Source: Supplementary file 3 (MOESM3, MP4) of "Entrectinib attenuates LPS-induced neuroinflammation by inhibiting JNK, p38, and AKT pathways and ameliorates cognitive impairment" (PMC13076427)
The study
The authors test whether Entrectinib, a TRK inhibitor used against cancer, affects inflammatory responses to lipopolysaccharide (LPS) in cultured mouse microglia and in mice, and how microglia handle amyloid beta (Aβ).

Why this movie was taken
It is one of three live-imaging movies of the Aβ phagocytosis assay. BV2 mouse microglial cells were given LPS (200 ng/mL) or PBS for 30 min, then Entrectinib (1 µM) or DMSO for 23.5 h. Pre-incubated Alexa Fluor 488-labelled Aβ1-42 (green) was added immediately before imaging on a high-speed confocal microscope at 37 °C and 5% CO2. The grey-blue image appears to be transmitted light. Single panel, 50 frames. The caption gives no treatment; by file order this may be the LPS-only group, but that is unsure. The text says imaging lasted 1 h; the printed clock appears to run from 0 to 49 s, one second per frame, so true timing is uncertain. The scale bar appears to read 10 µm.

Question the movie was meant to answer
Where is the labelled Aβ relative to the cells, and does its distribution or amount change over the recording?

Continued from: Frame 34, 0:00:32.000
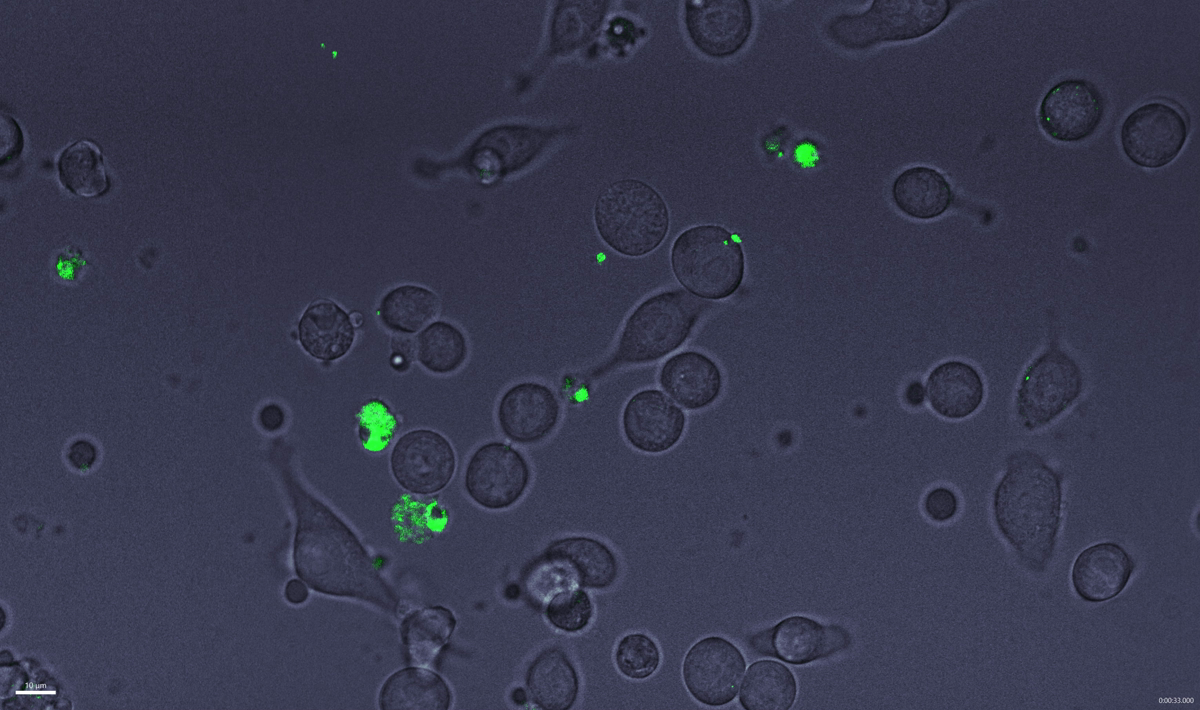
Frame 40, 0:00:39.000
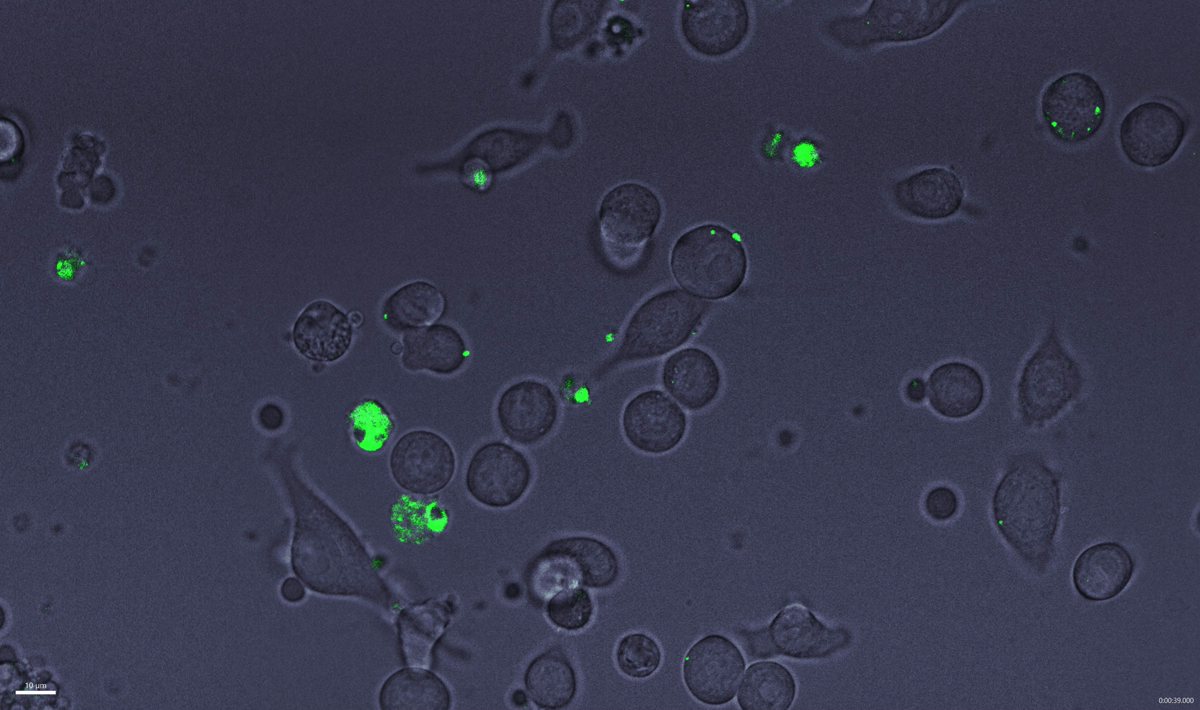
The best engulfment candidate weakens. On the spindle cell near the top, the Aβ-loaded body regains strong signal over several frames and now bulges clearly past the cell's lower edge, while the cell pushes out a lobe at its far end. The earlier dimming was therefore probably loss of focus, as suspected, and the body is more likely attached to the surface than sealed in a phagosome.

More cells are failing. At far upper left, the blebbing cell breaks into dark, granular lobes that have bound almost no visible Aβ. A small dark sphere below it carries faint specks on one edge before its smooth body turns granular at 0:35, and keeps that modest label afterwards, so here a little surface binding came before the change in texture. The cell beside the former trio also looks coarsely granular and bears small blebs, again without visible Aβ. The large round cell above the central group shrinks and bulges into a refractile cap, possibly a bleb; no cleavage furrow supports my mitosis suggestion.

Living cells gain modestly: two of the touching cells hold edge specks, and the upper-right cell shows brighter clusters just inside its margin after a brief dimming, consistent with attachment or uptake. Remnants still hold most Aβ.

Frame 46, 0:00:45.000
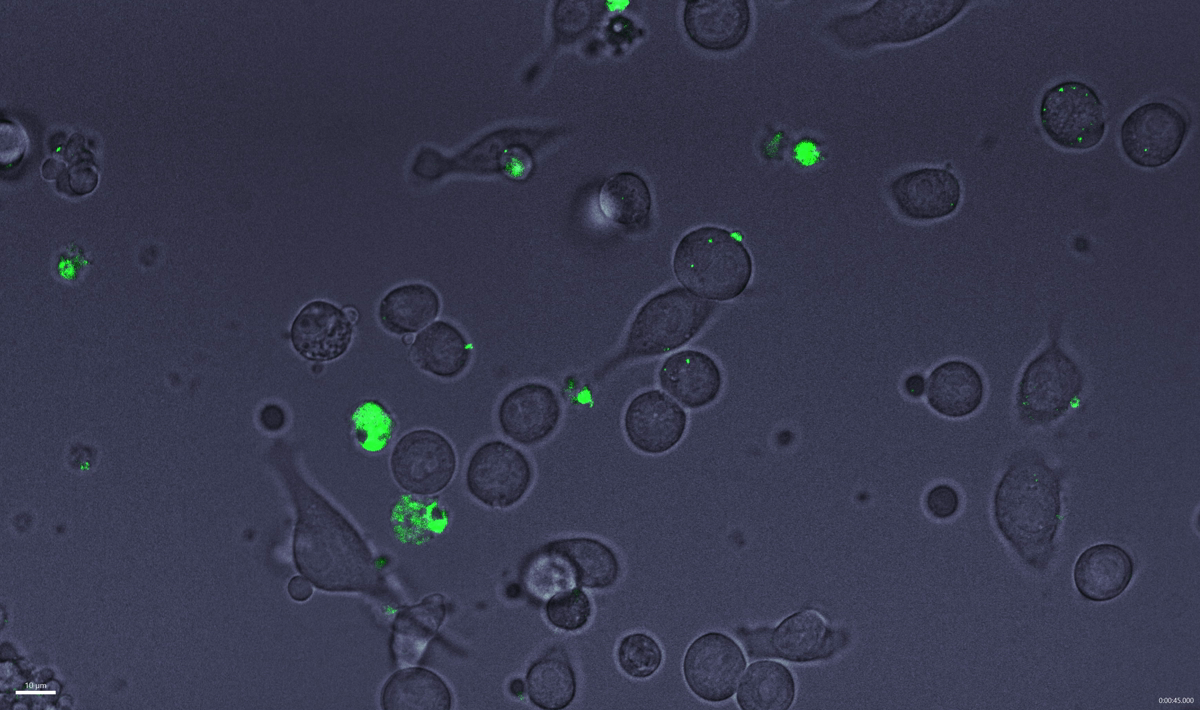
The round cell above the central group now looks more like a dividing cell than a blebbing one. Its cap enlarges into a textured lobe nearly the size of the parent body, joined by a narrow neck. The parent falls from about 18 µm when fully round to about 15 µm, roughly half its volume if spherical. The lobe then swings out of focus, leaving a still smaller round cell beside a blur. That fits cytokinesis with one daughter lifting off, so I dismissed mitosis too readily, although a giant bleb remains possible without visible chromosomes or a midbody.

The spindle cell near the top reverses polarity, retracting its far lobe and extending one at the opposite end. Its Aβ-loaded body dims, then brightens, and shifts about 9 µm away from the new lobe. Rearward cortical flow carrying a surface-bound body would do this; engulfment is not shown. A single speck flashes in the new lobe at 0:44.

A strongly Aβ-positive body comes into view at the upper edge of the field at 0:41, beside a grape-like cluster of vesicles, adding label without uptake. Small specks increase on living cells: the large rounded cell holds two well inside its outline, and a neighbour below gains two. This strengthens the case for attachment or uptake. The fragmented cell at far upper left now has a faint Aβ signal, again after breakdown. Remnants still dominate.

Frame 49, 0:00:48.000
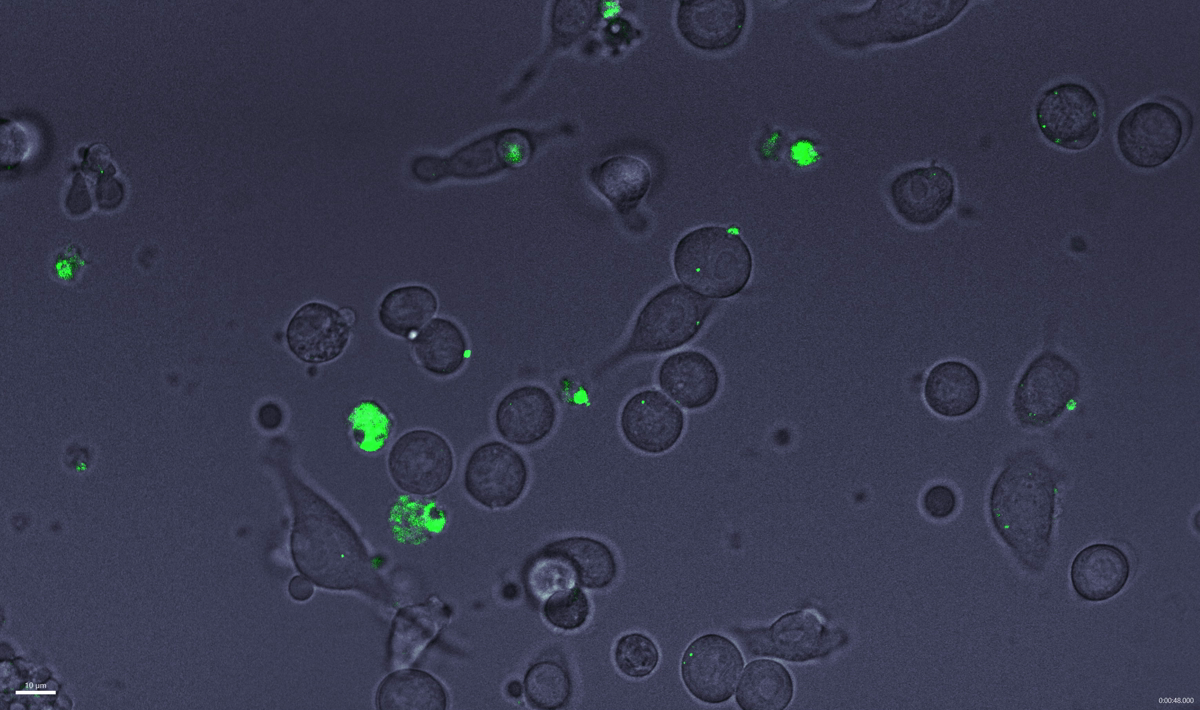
The round cell above the central group leaves both readings open. Its out-of-focus lobe now overlies the cell body, and a narrower extension lengthens from the opposite side, with no separate daughter resolved. A large bleb travelling around the cortex, driven by actomyosin contraction, would explain this, but so would a daughter lifted above the focal plane while its sister blebs, as cells often do just after division.

Aβ on living microglia redistributes rather than building up. The large rounded cell keeps its labelled edge particle and one of two inner specks. Its neighbour in the pair below loses its bright specks as one returns in the adjoining cell near their contact, where that cell had shown one before, probably through focus or surface movement; transfer is not shown. The lower-left spindle cell shows a single speck well inside its outline for the first time in this frame, too brief to call uptake.

At far upper left, the fragmented cell spreads into separate lobes, still with little Aβ, so breakdown alone does not ensure strong binding. Near the top, the Aβ-loaded body stays distinct at the trailing end of the spindle cell as the cell body advances beneath it, and remnants still hold most Aβ.

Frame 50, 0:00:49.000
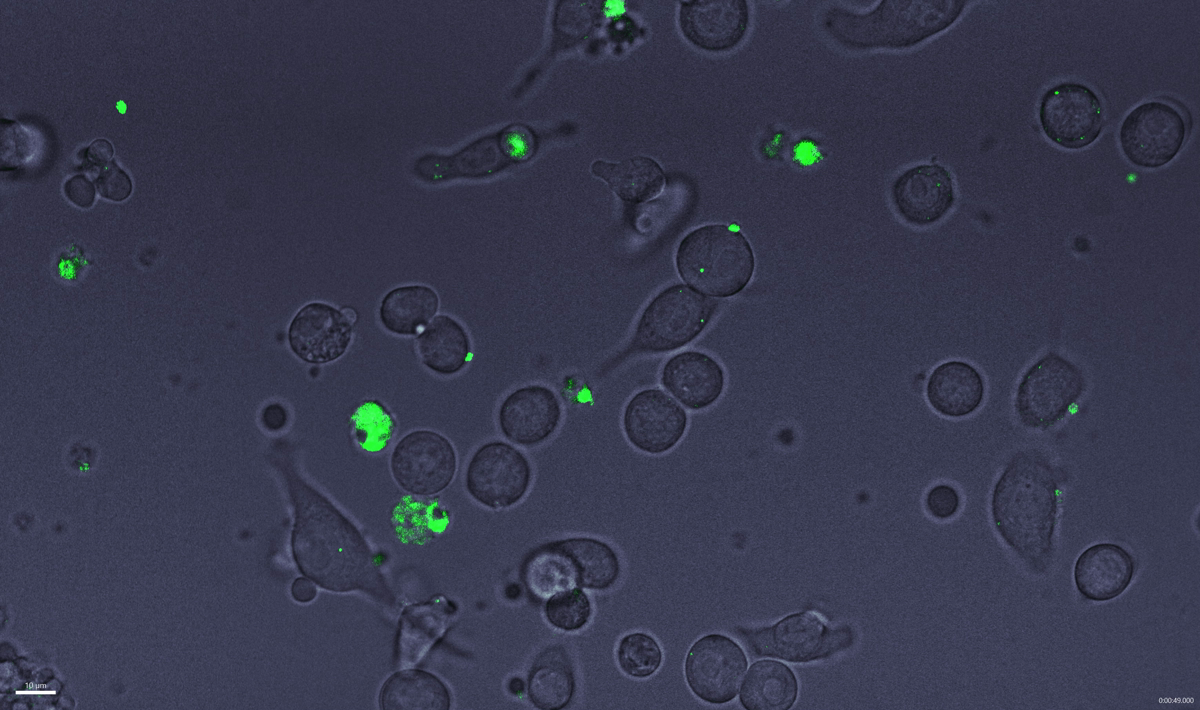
The round cell above the central group ends the movie pushing out membrane on two sides, a blunt knob on one and a broad, out-of-focus lobe with a ring-like inclusion on the other, while its body comes into focus. Large cortical protrusions driven by actomyosin pressure fit, but the lobe could be an overlying daughter or another cell.

On the spindle cell near the top, several small Aβ specks now lie within the leading lobe, where only isolated specks had flashed before, while the Aβ-loaded body at the trailing end remains distinct and brightens. Capture from the medium, or fragments taken from that body, could supply them, but one frame cannot show uptake. The large rounded cell keeps its edge signal and one inner speck. Free clumps appear at far upper left and upper right, so Aβ is still available.

Overall, well over four-fifths of the labelled area still lies on probable dead-cell remnants and large bodies. Living microglia carry more small specks than at the start, the field count rising from about 10 to about 23, consistent with attachment and perhaps limited uptake, without clear engulfment.

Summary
BV2 microglia can bind aggregated Aβ through surface receptors and draw it into phagosomes using actin; LPS can alter this. Here, dead or dying cell remnants compete for the label. At 0:00, a few small granular bodies hold nearly all visible Aβ while intact cells carry little. Most bodies gain label by 0:05, probably by binding newly added Aβ, and the large ones keep filling slowly. Between 0:11 and 0:12 a vacuolated cell collapses into a granular remnant, which is Aβ-positive by 0:13 and gains label to the end. Another cell blebs and fragments from about 0:30 but binds little. Living cells keep reshaping, probably through adhesion turnover and actomyosin contraction, but rarely hold large clumps. Small specks at or within living cells flicker from the start and become commoner later; some travel with a motile cell. A spindle cell draws an Aβ-loaded body from its process tip onto its cell body by 0:33, and it lies at the cell's trailing end at 0:49, still distinct. If imaging lasted an hour, each clock second is about 70 s.

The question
Mostly, for distribution and amount. Well over four-fifths of the labelled area lies on probable dead-cell remnants and large bodies at both start and end, with the rest as specks on living cells and occasional free clumps. Labelled area rises about 2.7-fold, most steeply by 0:05, dips around 0:32 as one body leaves focus, then recovers; bodies entering view, such as one at the upper edge from 0:41, contribute. Small specks away from the large bodies rise only from about 10 to 23. In the paper's two companion movies the same count rises from about 10 to 250 and from about 12 to 130, more than their greater cell numbers would seem to explain, so living cells here gain far less Aβ. The treatments are not stated; if this is the LPS-only group, reduced capture would fit, but another BV2 study found that LPS raises Aβ uptake (PMC8266108). These are single fields, and the cells here are rounder and fewer. Internalisation and clearance are not established, because one plane cannot separate surface-bound from engulfed Aβ.

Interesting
First, bulk Aβ accumulates on a cell only after its collapse (from 0:12), and a smooth dark sphere became granular and labelled in one step at 0:02. Yet a lobed, blebbing cell at far upper left binds little (0:39 to 0:49), and several smooth dark spheres stay unlabelled. Binding may need a permeable membrane rather than blebbing alone. I am confident of the order in the collapsed cell, less of the mechanism; one small sphere carried faint edge specks before turning granular. Propidium iodide and annexin V during imaging would test it.

Second, whole-field fluorescence would mislead here. It rises 2.7-fold, driven by remnants, while living cells gain few specks compared with the companion movies. Scoring only viable cells, per cell, in replicate wells with treatments identified would show whether capture truly differs or the culture is simply less healthy and adherent.

Third, the spindle cell's Aβ-loaded body moves about 9 µm away from the new lobe as the cell reverses polarity (0:39 to 0:45), ending at its trailing end, while specks appear in the leading lobe. Rearward cortical flow carrying a surface-bound body fits better than a sealed phagosome, but stalled efferocytosis or nibbling remains possible. Z-stacks with membrane and LAMP1 markers, trypan blue quenching of surface label and cytochalasin D would distinguish these.

